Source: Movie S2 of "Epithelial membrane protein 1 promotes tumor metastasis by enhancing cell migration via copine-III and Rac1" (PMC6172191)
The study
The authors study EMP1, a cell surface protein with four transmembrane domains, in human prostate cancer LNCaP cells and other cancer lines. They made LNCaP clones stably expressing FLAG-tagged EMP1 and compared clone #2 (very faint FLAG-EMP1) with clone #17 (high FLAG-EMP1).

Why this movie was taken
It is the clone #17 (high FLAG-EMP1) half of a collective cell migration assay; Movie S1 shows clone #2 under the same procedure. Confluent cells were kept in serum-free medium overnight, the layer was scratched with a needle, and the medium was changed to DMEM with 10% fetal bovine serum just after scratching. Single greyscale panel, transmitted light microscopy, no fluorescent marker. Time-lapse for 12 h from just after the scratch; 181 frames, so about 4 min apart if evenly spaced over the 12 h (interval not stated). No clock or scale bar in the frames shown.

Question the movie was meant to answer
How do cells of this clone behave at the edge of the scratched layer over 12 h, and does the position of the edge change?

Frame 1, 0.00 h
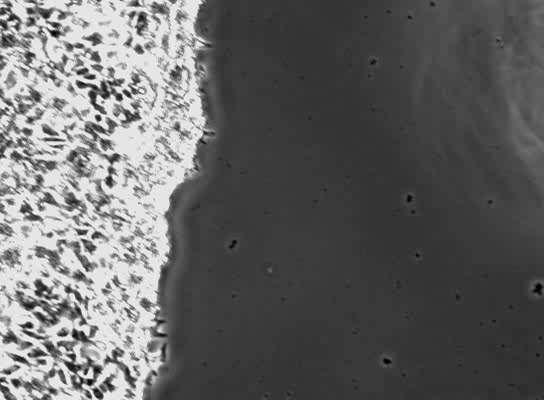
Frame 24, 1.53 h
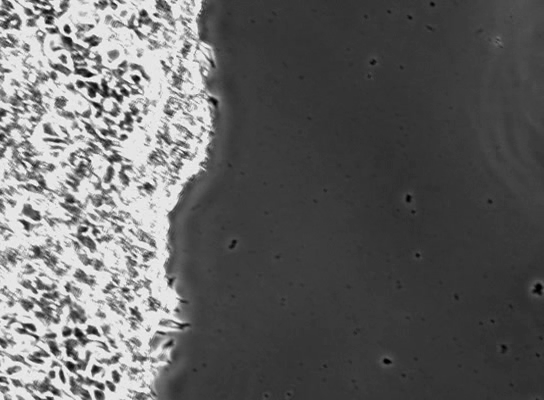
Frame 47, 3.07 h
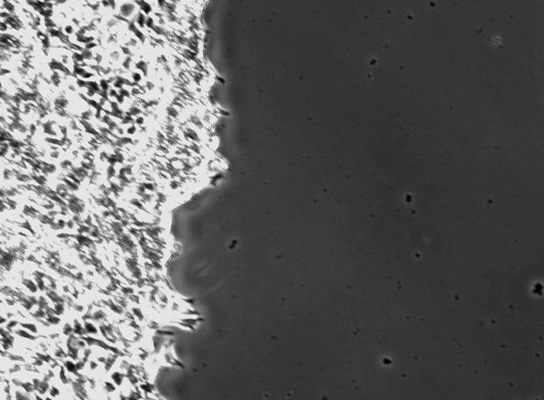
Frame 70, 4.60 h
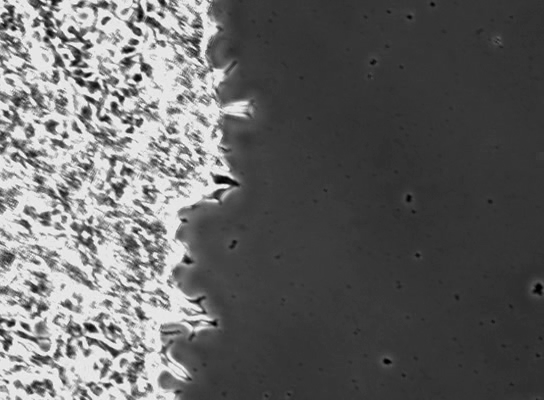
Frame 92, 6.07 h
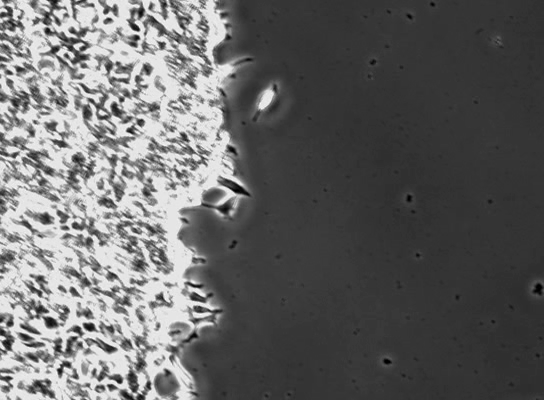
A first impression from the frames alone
The margin changes from a smooth outward bulge to a scalloped edge of cusps and concave arcs, suggesting two successive modes of advance. Seen: up to about 2.0 h the advanced stretch moves out with a rounded, mostly smooth convex outline and only a few small spikes. From about 2.4 to 3.1 h the corner sharpens and spikes multiply. By 4.6 h the margin runs concave between pointed cells. Inference: a convex, nearly smooth front without measurable delay fits passive expansion of a crowded sheet once its neighbours are lost. Cusps joined by concave arcs fit a margin under tension, pulled at discrete footholds. The notes mention both possibilities but not the change in sign of curvature, which could time a switch from relief of crowding to traction. Saturated contrast could hide early thin lamellipodia.

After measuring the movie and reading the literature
Smooth advancing wound edge later becomes scalloped
In one scratched layer of prostate cancer cells all three stretches of edge became more scalloped over about 3 to 5 hours, as in known wound assays, and nothing in the film shows that cells were first pushed out by crowding and later pulled.

No force, tension, actin or density test can be run on this movie, and there is only one scratch of this clone. Within those limits the shape change is real and its proposed cause is not supported.

A free sheet edge usually grows uneven as some marginal cells protrude and get ahead. Here 3 of 3 stretches become more scalloped by 3 to 5 h: the locally concave fraction goes from 0.33 to 0.44, 0.20 to 0.51 and 0.12 to 0.35 between frames 1 and 70. Four segmentations agree for the outer stretch and debris shows no drift over that time. The early smooth interval is found in only 1 of 3 stretches, the outer one (0.33 down to 0.24 at 2 h). Even there the edge starts spiky. Of three early spikes, one stays visible throughout, tilted along the margin, one shrinks away, and one lies flat and probably projects again. The outer stretch stays convex overall until 4.6 h, with arcs cut into it. Onset differs along the edge: one lower stretch is more concave by 1 h, while new lobes appear at the outer corner at 2.2-2.3 h.

Does this time a change from being pushed to pulling? In both periods motion is confined to roughly the first 60 px and is fastest at the edge. The outer strip speeds up in the second hour (4.4 to 6.7 px/h), unlike a decaying pressure, then falls to 3.1 as lobes form, which is the best hint of a change. The lower strip goes 3.4, 2.2, 3.7, a mixed result. Rows 205-290 barely move for 2 h and then advance, with no early bulge. In the low-EMP1 movie the edge first retreats, with inward motion deep into the sheet. Its upper stretch also becomes notched without advancing, so an uneven edge does not by itself prove traction. Needle damage remains possible, and a grey band, most simply a phase halo, could hide early lamellipodia.

The paper says only that #17 cells moved faster, some far ahead; Fig. 3g pictures a straight front at 0 h and an irregular one from 3 h. The nearest opened paper reports MCF7 edges changing from relatively smooth to very rough after 6 h; MDCK margins, scratched ones included, pass a quiet phase before leaders emerge. What is left as new is the timing in this clone: a new case of a known kind.

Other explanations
(a) Switch from passive crowding relief to traction, about 15%. The needed tests (force, density, contractility) cannot be run. FOR: outer stretch bows outward without measurable delay and slows near 2 h; in the lower strip speed falls from 3.4 to 2.2 px/h in the second hour, as decaying pressure could give. AGAINST: the outer strip instead speeds up (4.4 to 6.7); the lower strip returns to 3.7 px/h; rows 205-290 hardly move for 2 h (median edge 168 to 170) and advance 20 px by 4.6 h, with no early bulge; smoothing in only 1 of 3 stretches; at least one early spike persists. The S1 edge retreats at first, inward motion reaching 60-80 px deep, more like recoil of a tense sheet, though another clone. Convex edges are linked to crawling in another system, so convexity does not show passivity.
(b) Recovery from the needle (margin settling, respreading), about 20%. FOR: bright thick margin at frame 1; lobes appear suddenly at frames 34-36; S1 also reshapes after scratching. AGAINST: no fold seen opening. Needs height data.
(c) Imaging artefact: rejected for the scalloping (no drift, four segmentations). It does limit the early claim: the grey band ahead of the edge is alike at frames 1 and 30, and S1 has one too, most simply a phase halo, so early thin lamellipodia are neither shown nor excluded.

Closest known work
PMC4831833 (opened, passages): nearest. MCF7 cluster boundaries move little for 6 h after release, then go from relatively smooth to high roughness. Same: cancer-cell sheet, smooth then rough free edge. Differs: stencil release, later timing, little early movement.
PMC6110746 (opened, passages): MDCK margins pass 30-45 min without noticeable lamellipodial protrusion, then leader cells and outgrowths emerge; reported in scratch assays too; followers pull on future leaders. Same: delayed leaders. Differs: forces measured, MDCK, shorter delay; no crowding relief claimed in the passages read.
PMC12527913 (opened, passages): crawling at convex edges, purse-string at concave ones. Same: links curvature sign to mode. Differs: gap geometry, not a change with time in this clone.
PMC4510701 (abstract only): gap geometry and crawling versus cable. PMC13404738 (abstract only): growth-driven compressive closure with less edge undulation.
Left as new: only the timing and shape detail in this LNCaP clone.

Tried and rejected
My first draft said early spikes are lost before lasting ones form, and that S1 develops no comparable scalloping. Following the spikes and measuring three stretches in each movie narrowed both: at least one of three spikes persists, and S1's upper stretch does become notched. Also S1 upper contour: tortuosity rises 1.18 to 1.46 and tips from 1.2 to 3-4.6, partly because the outline includes a dark object fixed near row 150. Curvature skew was noisy and differed between stretches, not relied on. Drift and repeated frames: none found; whole-gap cross-correlation failed at some frames, replaced by debris tracking. Band flicker ahead of the edge rose 1.6, 1.75, 2.5 in #17 against 0.9-1.25 in S1, but edge movement contributes. Row-maximum edge jumps when a cell detaches after frame 70, so later edge speeds were not used. Seven literature searches; two gave no closer match.

